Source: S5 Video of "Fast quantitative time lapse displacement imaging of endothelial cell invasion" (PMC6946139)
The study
The authors combine light-sheet microscopy with image registration to measure how a collagen gel deforms around human umbilical vein endothelial cells (HUVEC) that invade it from a dense cell layer and form sprouts in culture.

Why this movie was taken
It shows several neighbouring sprouts and the cell layer together. It is a 3D rendering of the segmented cell surface (from LifeAct-GFP, F-actin), not raw fluorescence. Surface colour is the size, not direction, of the absolute gel displacement next to the cells, in discrete steps (bar 0 to 5, blue low, red high; unit not printed, presumably µm). It is computed from fluorescent beads in the gel, relative to a relaxed reference at the end of the recording, so values there are near zero by definition. Cytochalasin D (disrupts actin) was added to obtain that reference, at 135 min if, as seems likely, this is the main multi-sprout dataset. One stack per minute; clock in h:min, 00:00 to 04:14. Volume about 190 x 190 x 170 µm; no scale bar.

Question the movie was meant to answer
How large is the gel displacement at different places on the sprouts and cell layer, and how does it vary over time and between sprouts?

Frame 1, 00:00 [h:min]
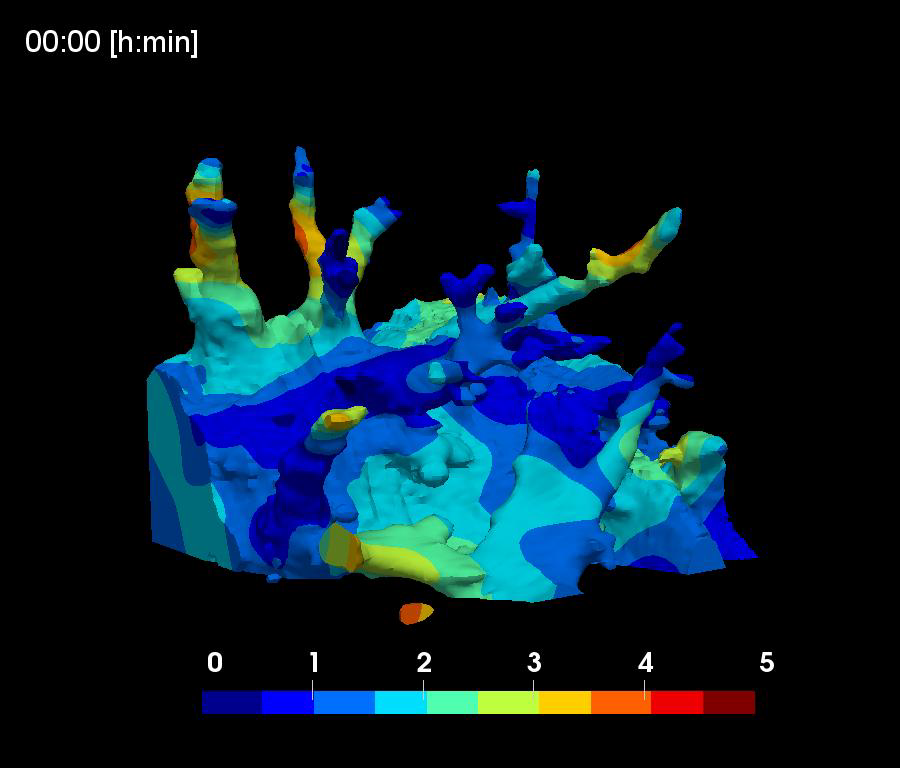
Human endothelial cells have left a dense layer and are invading a collagen gel as multicellular or single-cell sprouts, an in vitro version of early angiogenesis. In such sprouts, actin polymerisation typically pushes protrusions forward, while actomyosin contraction, transmitted through integrin adhesions, pulls on collagen fibres. The gel stores part of that pull as elastic strain. The experiment measures how far the collagen beside each cell surface sits from its relaxed position, then probably disrupts actin with cytochalasin D near 135 min to let the gel recoil.

At the start the gel is already under load, so the cells were pulling before recording began, and the load is uneven. Three long sprouts carry the largest displacements, about 3 to 4, along their shafts, falling to about 0.5 to 2 at their tips. Several shorter or branched sprouts sit below 1, while one sprout low on the near side reaches about 3 at its end but near zero along its body. Most of the layer lies between 0.5 and 2.5. Neighbouring sprouts therefore differ in mechanical state, perhaps through contractility, adhesion or local gel stiffness. Low displacement need not mean low force: opposing pulls from neighbours, or from the two ends of one sprout, can cancel.

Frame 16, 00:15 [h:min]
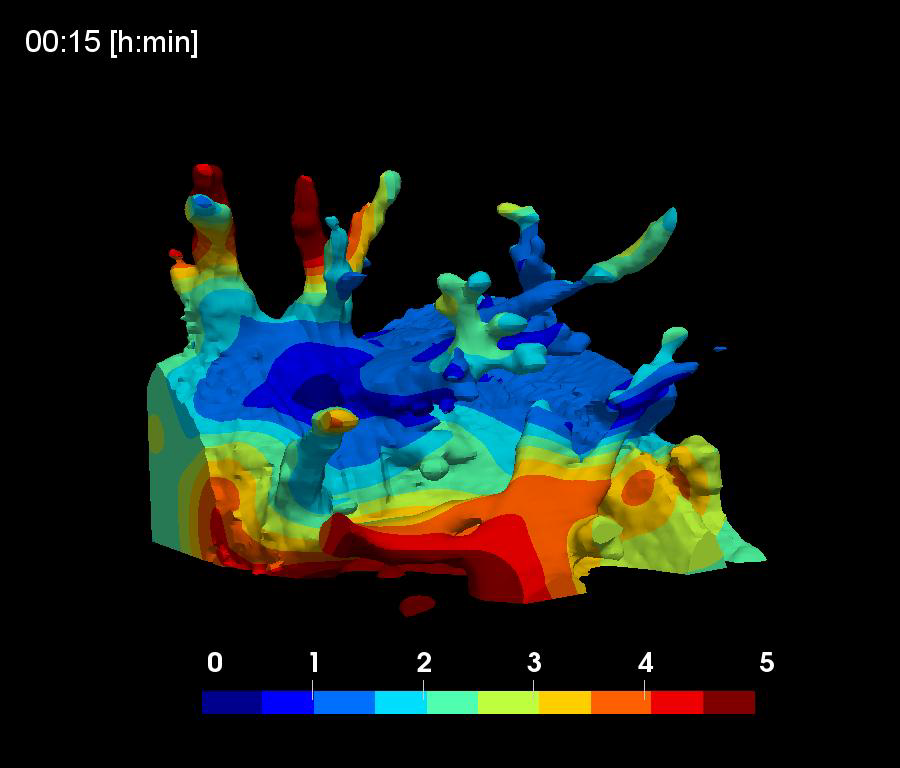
The cells load the gel gradually, and then the record jumps. From 00:00 to 00:14 displacement climbs steadily beside the near, lower part of the layer, from about 1.5–2.5 to 3–4, and the shafts of the two long sprouts at one side pass 4. The right-hand long sprout stays near 3–3.5. A steady, local rise fits building actomyosin tension.

The single step from 00:14 to 00:15 is different in kind. The lower layer reaches 4 to 5, the two loaded sprouts exceed 4 to their tips, and one of them loses its thin tip. The branched central sprout goes from below 1.5 to about 2–3 with thicker arms, while the right-hand sprout falls to about 2–2.5. Cell outlines move about two and a half times as far as in a usual minute, and beads in the gel far from any cell shift too, by roughly 1–1.5.

So an interruption in recording, perhaps with handling or a gel shift, is likelier than one coordinated contraction, and the rise cannot be timed. It is not the general fall expected when actin tension is lost.

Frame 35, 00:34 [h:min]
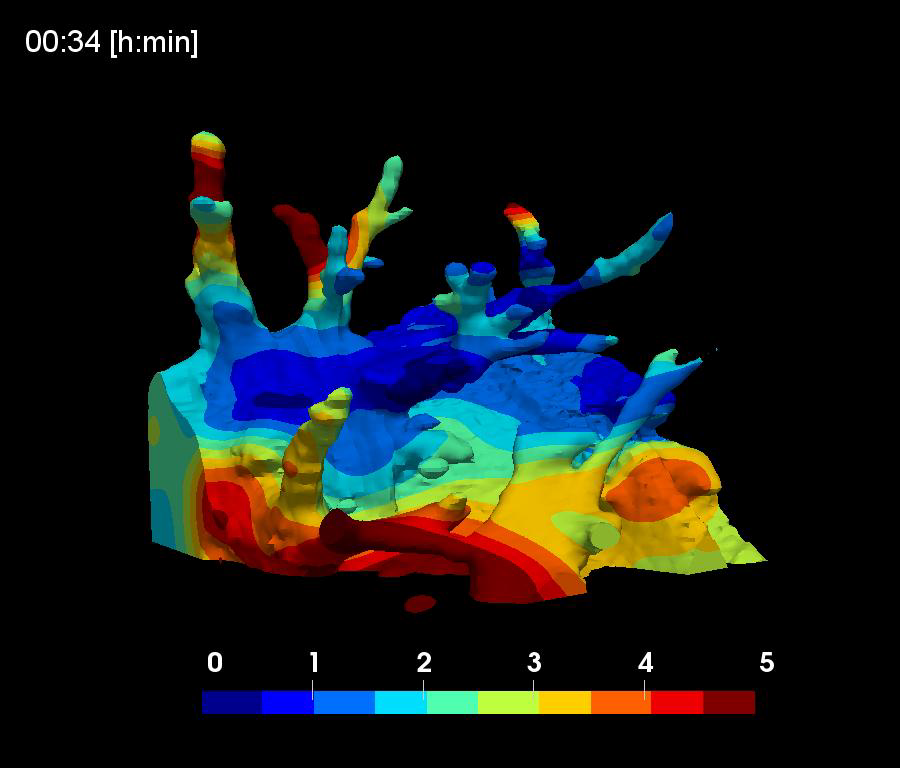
The sprouts are now redistributing load locally rather than tensing together. On the near sprout, displacement along the shaft climbs from about 1.5–2 to 3–3.5, while its tip peaks near 4 around 00:24 and then drops to about 2.5–3. Probably the tip adhesions slip or turn over as actomyosin pull builds along the shaft.

The tallest sprout advances its tip after 00:28, and gel beside the new end reads only 2.5–3.5 above a shaft still over 4.5; its side branch retracts over the same minutes. Protrusion thus seems to run ahead of the heavily strained gel. The neighbouring loaded sprout bends and shortens without unloading. The hooked sprout's tip rises to about 4 while its base falls below 1.

The branched central sprout and the right-hand one decline to about 1–2, as low displacement spreads across the upper layer. These opposite, gradual changes argue for local control, not one shared shift, during this interval.

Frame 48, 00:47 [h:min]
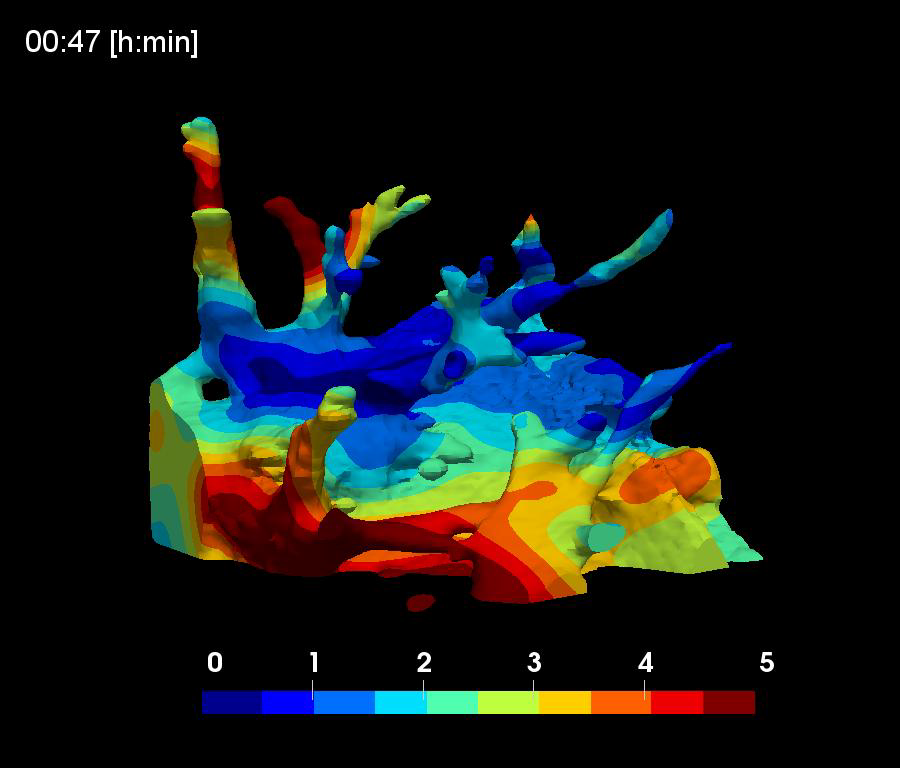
The near sprout contracts and hauls the gel toward itself, then lets go. Between 00:34 and 00:36 displacement along its shaft jumps from 3–3.5 to above 4.5, holds for about nine minutes, then drops to 3–4 by 00:47, while its tip stays near 2.5–3.5 and the gel at its base stays above 4.5. Bead vectors from the same recording show gel above and below the sprout moving inward by about 2 or more, then outward again from 00:47. So this is a real local pull and release, like those described around other endothelial sprouts [PMC4763258], rather than a shift in the segmented surface. Actomyosin contraction is the likely motor; adhesion slip could explain the quick release. The layer behind it and the lobe at the layer's far end rise and fall slightly over the same period.

Elsewhere, the sprouts are remodelling their tips. The tallest sprout keeps advancing, with only 1.5–2.5 at its new end. The forked sprout withdraws its long arm by about 00:42 and rebuilds a shorter fork. The hooked sprout's blunt tip, above 4 at first, shrinks to a thin point. The right-hand lower sprout sends out a thin point while its shaft stays mostly below 1.5. A small gap opens in the layer beside the tallest sprout's base, perhaps from cells parting.

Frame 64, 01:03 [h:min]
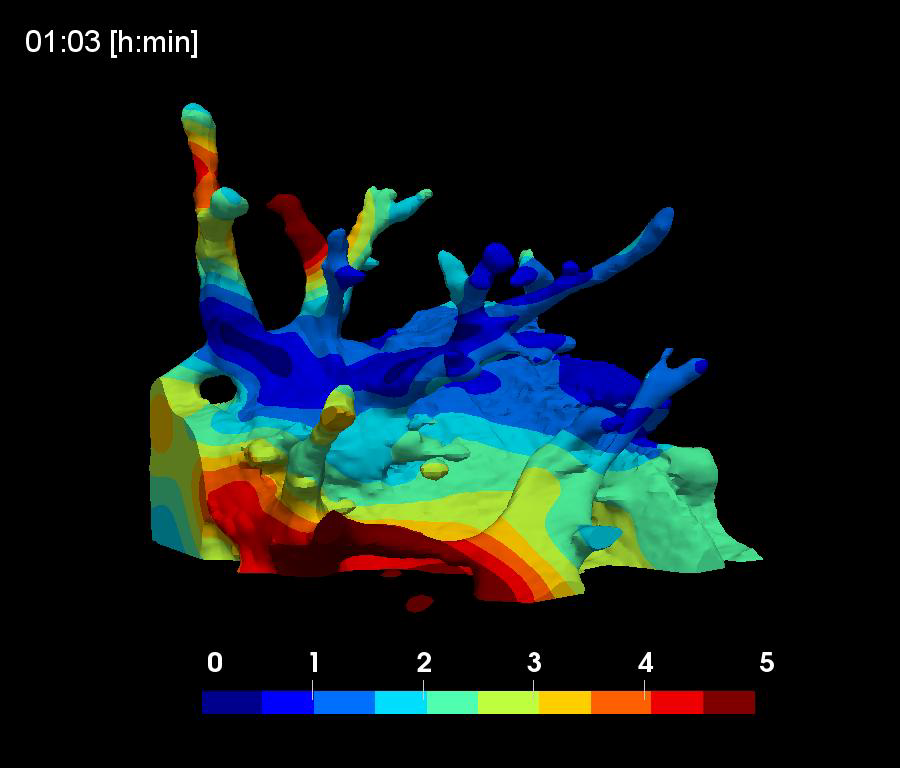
The cells are letting much of the gel relax, at different times in different places, which suggests local loss of tension or adhesion rather than one shared shift. The near sprout unloads first: displacement along its shaft drops from 3–4 to 2–2.5 by 00:52, then recovers only slightly, while its tip stays near 2.5–3.5 and the gel at its base above 4.5. Bead vectors show the gel springing outward around it. The tip probably remains anchored after the shaft's pulse ends. The hooked sprout lets go next: beads beyond its tip move by about 1.5–2 around 00:52, and it shrinks to a low stub with surrounding displacement mostly below 1. Its last tip adhesions have probably released. The lobe at the layer's far end holds near 3–4 until 00:52, then falls to 2–2.5 by 01:00. Meanwhile the middle of the layer rises slightly, to 1.5–2, and the bent sprout stays above 4.5.

Protrusions keep turning over at low displacement. The tallest sprout regrows a blunt side branch while its strained upper shaft eases to about 3.5–4.5; the right-hand lower sprout swaps its thin point for a fork. The central sprout's broad base thins into separate arms at mostly 0.5–2. The gap beside the tallest sprout widens and rounds, which fits cells parting under tension, although thin cell edges could escape segmentation.

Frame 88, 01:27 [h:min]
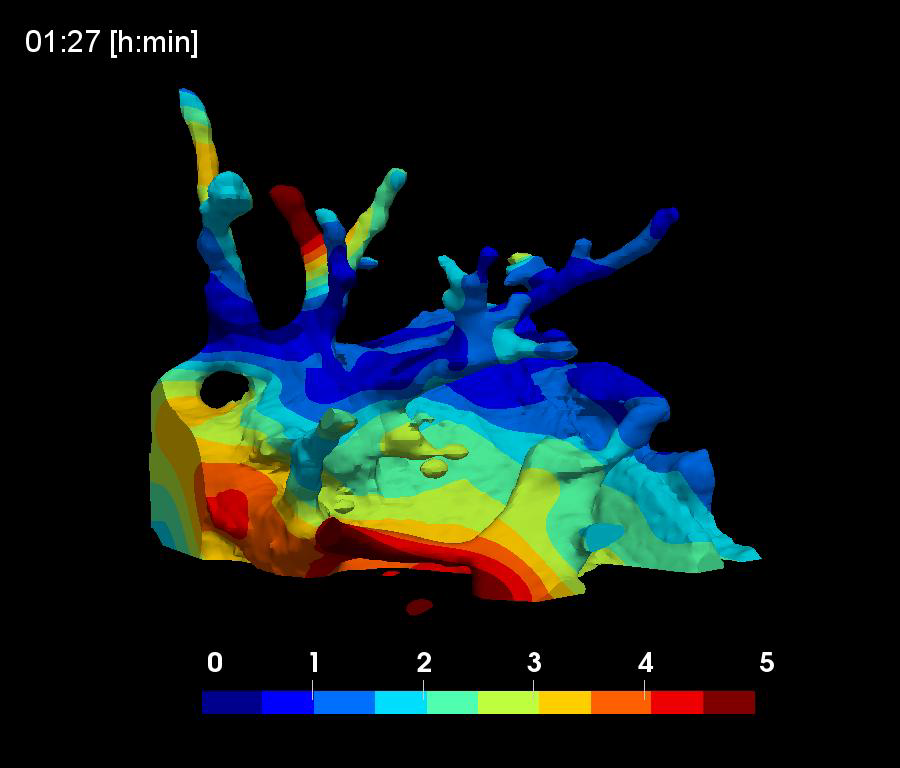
The right-hand lower sprout pulls briefly, lets go and then collapses. Load starts to rise at 01:05, while its fork is still open. By 01:07 the fork has become a blunt tip at 2–2.5, and by 01:08 the layer near its base reaches 3–4. The tip is back at 1–1.5 by 01:11, yet the sprout still stands; only between 01:11 and 01:15 does it shorten, ending as a bent stub at 0.5–1.5 with nearby gel below its starting level. Load therefore builds before the fork is lost and fades before the sprout withdraws. This order fits a contraction pulse that ends in adhesion release, followed by retraction, although the adhesions themselves are not seen.

The near sprout keeps unloading and shortens: its shaft falls to about 1.5–2, its tip to about 2.5, and now the gel at its base eases to 3.5–4, so the tip anchorage inferred earlier has weakened.

Protrusion continues without added load. The tallest sprout lengthens while its upper shaft relaxes to 3–3.5, and the forked sprout resolves into one extending process. The bent sprout still holds above 4.5, so relaxation remains selective.

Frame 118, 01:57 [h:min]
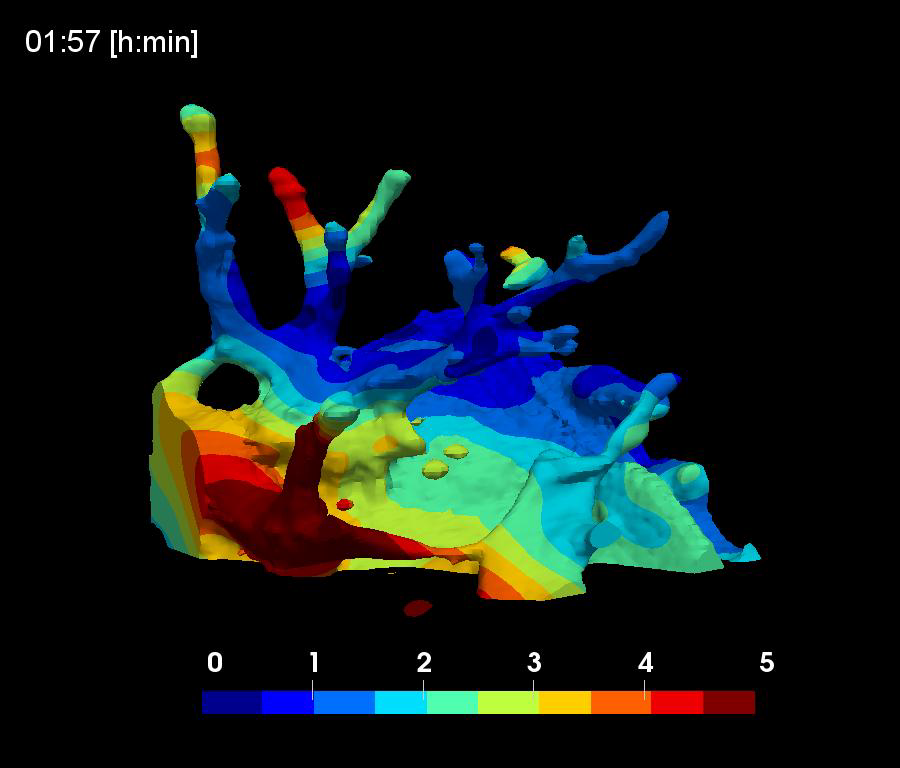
The near sprout loads a second time, so its earlier relaxation was the trough of a repeating pull-and-release cycle rather than a lasting loss of grip. Displacement along its shaft creeps from 1.5–2 to 2.5–3.5 by 01:42, jumps above 4 by 01:47 and exceeds 4.5 by 01:52, about 70 minutes after its first jump. The adjoining layer follows, while the tip stays in place at 2–2.5. Bead movement is again concentrated around this sprout while most of the gel stays quiet. This probably reflects renewed actomyosin contraction along the shaft and base. Because only magnitude is shown here, the quiet tip could be weakly pulling or balanced by opposing pulls.

The layer's lower front lobe meanwhile unloads from above 4.5 to about 3–4, and the bent sprout eases to 4–4.5, so a uniform gel shift is unlikely.

The tallest sprout withdraws its low-displacement tip by 01:37; its end then sits where gel displacement is 2–3. Beside the right-hand lower sprout's bent stub, a new slender arm grows from the same base after 01:28, so the cells there can still protrude although the old tip has not re-extended.

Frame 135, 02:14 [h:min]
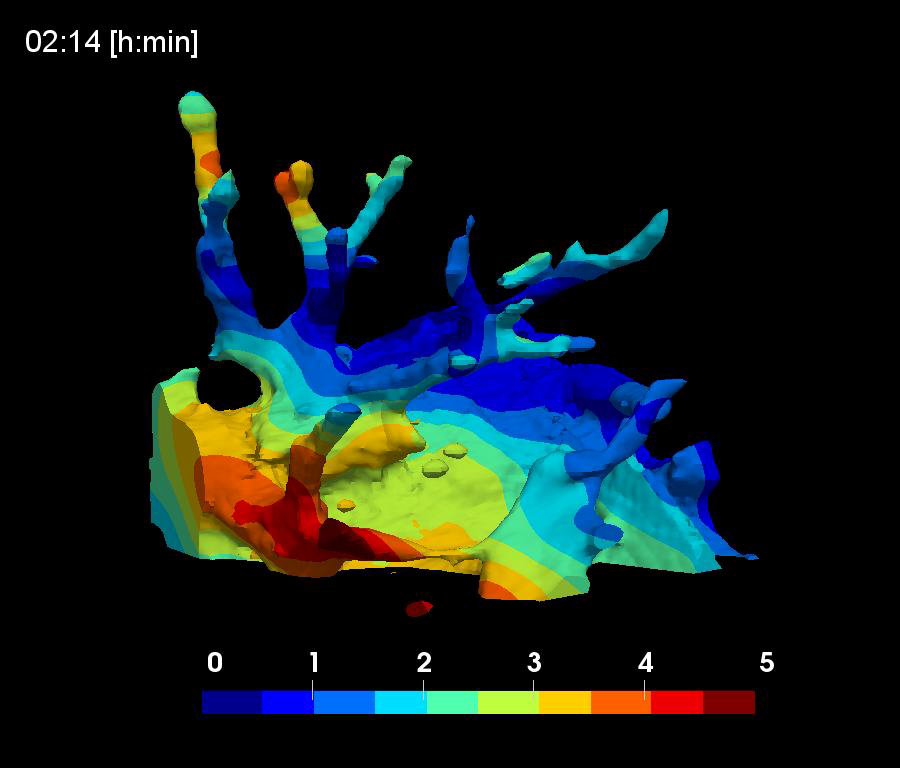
The near sprout enters another release phase, and this time the unloading appears first at its tip and then spreads down the shaft. The tip eases from 2–2.5 to 1.5–2 by 02:03 and 1–1.5 by 02:06; the upper shaft follows, falling from above 4.5 to about 3.5–4, while the base stays mostly above 4. The sprout keeps its length, so weakening tip adhesions or fading actomyosin tension are more likely than collapse.

The middle of the layer meanwhile rises to 2.5–3 and the right-hand long sprout to 1.5–2, so load is still being redistributed. If cytochalasin D comes near 02:15, this decline precedes it.

Protrusions keep remodelling. The bent sprout's tip splits into two lobes as displacement eases to 3–4, and the forked sprout buds a new side branch. A piece of the central sprout appears detached around 02:08–02:11, then rejoins as a slender process, probably because its thin link escaped segmentation. The gap's outer rim opens, perhaps because cells part or their edge becomes too thin to segment.

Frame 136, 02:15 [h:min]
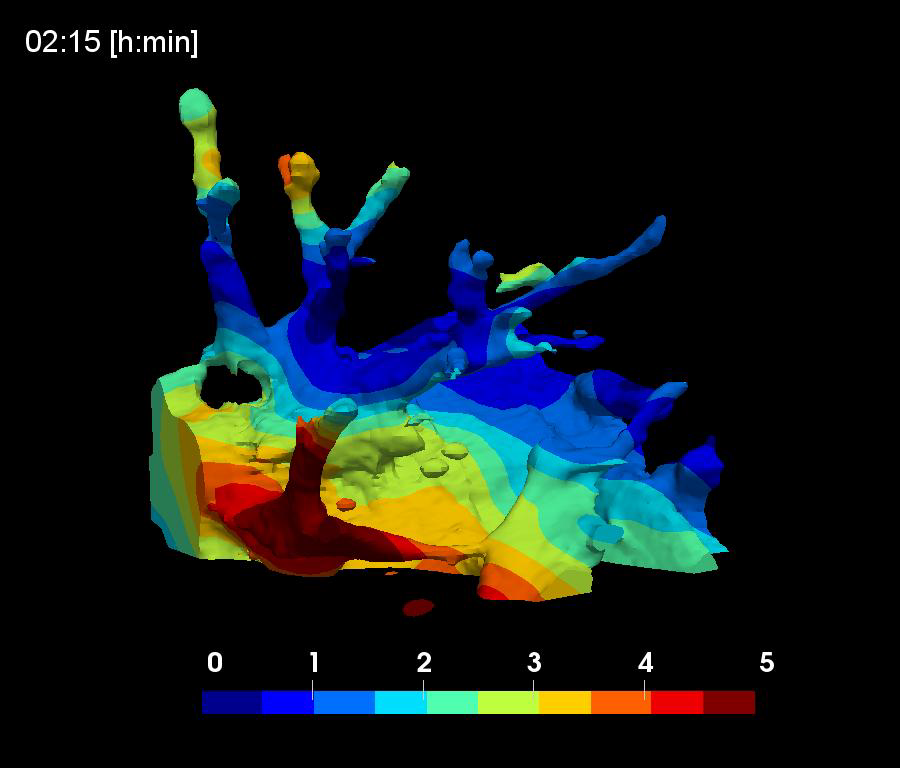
The cells have not lost their grip on the gel, but this step is probably not one minute of biology. The near sprout's release appears reversed: displacement along its shaft rises from about 3.5–4.5 to above 4.5 and its tip from 1–1.5 to about 2–2.5, while the adjoining layer reaches 3–3.5. The tallest sprout's shaft instead falls from 3–4 to about 2.5–3.5, the right-hand long sprout drops to about 1–1.5, and displacement below 1 spreads along the ridge between the central sprouts.

Several sprouts change shape at once: the central sprout shows two blunt lobes instead of a thin tip, the right-hand lower sprout loses much of its visible stalk, and the gap's open rim is closed again. Cell outlines move about three times as far as in a usual minute, and beads far from the cells shift as well, as at 00:15. That fits a recording break at the presumed drug addition, during which the cells remodelled for an unknown time and the gel may have been disturbed. The near sprout could have contracted again in the break, but a sudden contraction cannot be inferred. Actin loss should relax the gel broadly, which has not yet happened.

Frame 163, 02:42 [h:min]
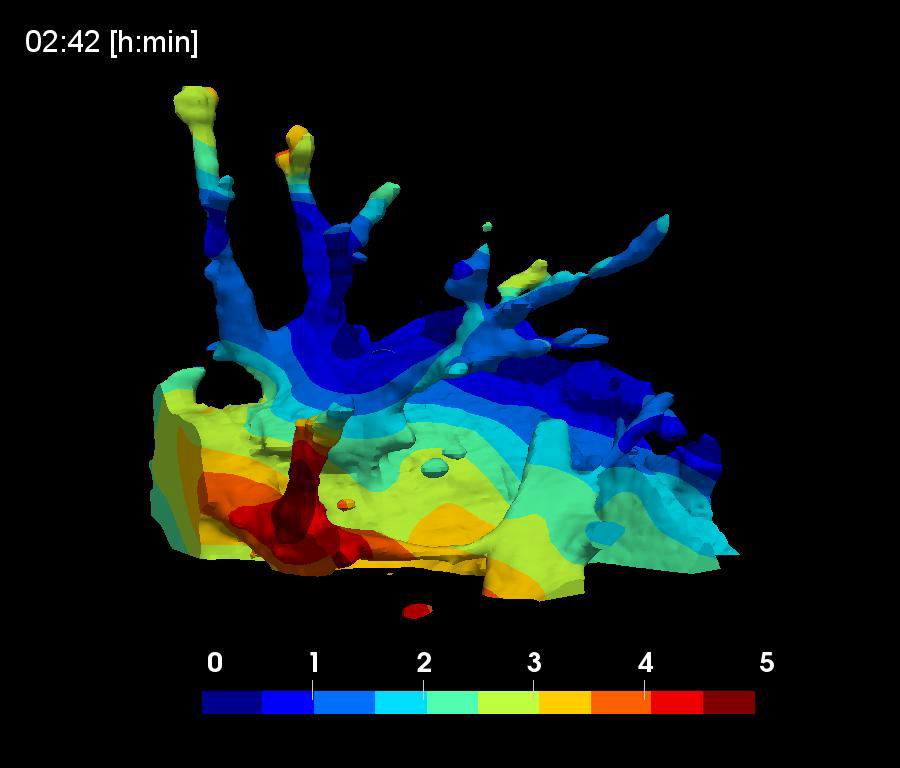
The cells still hold most of their load and keep extending 27 minutes after the presumed cytochalasin D addition. That does not rule the drug out. In a companion recording of another sprout given the relaxing agent, the sprout lengthened by about 20 µm over the next hour, and its outline settled only after nearly two hours. Slow action is therefore possible, and early shape change is a poor test of it.

The near sprout's shaft stays above 4.5 until about 02:33, so the 02:15 step was not a brief spike, then its base eases mostly to 4–4.5 by 02:42. The lower front lobe drops from 3.5–4.5 to mainly 2.5–3.5 by 02:28, and the upper middle layer loses about half a unit. The tallest sprout instead climbs to 3–3.5 by 02:28, then falls to 2–3 by 02:38. These staggered changes fit local turnover of contraction and adhesion, though early drug action could contribute to the late easing.

The tallest sprout reaches the top of the imaged volume by about 02:28, so its true tip is no longer seen. The bent sprout advances with its tip at 2.5–4 while its upper shaft falls below 1, so the displaced gel lies near the growing end. The right-hand lower sprout rebuilds slender arms, and the central sprout's base rises to 1–2.

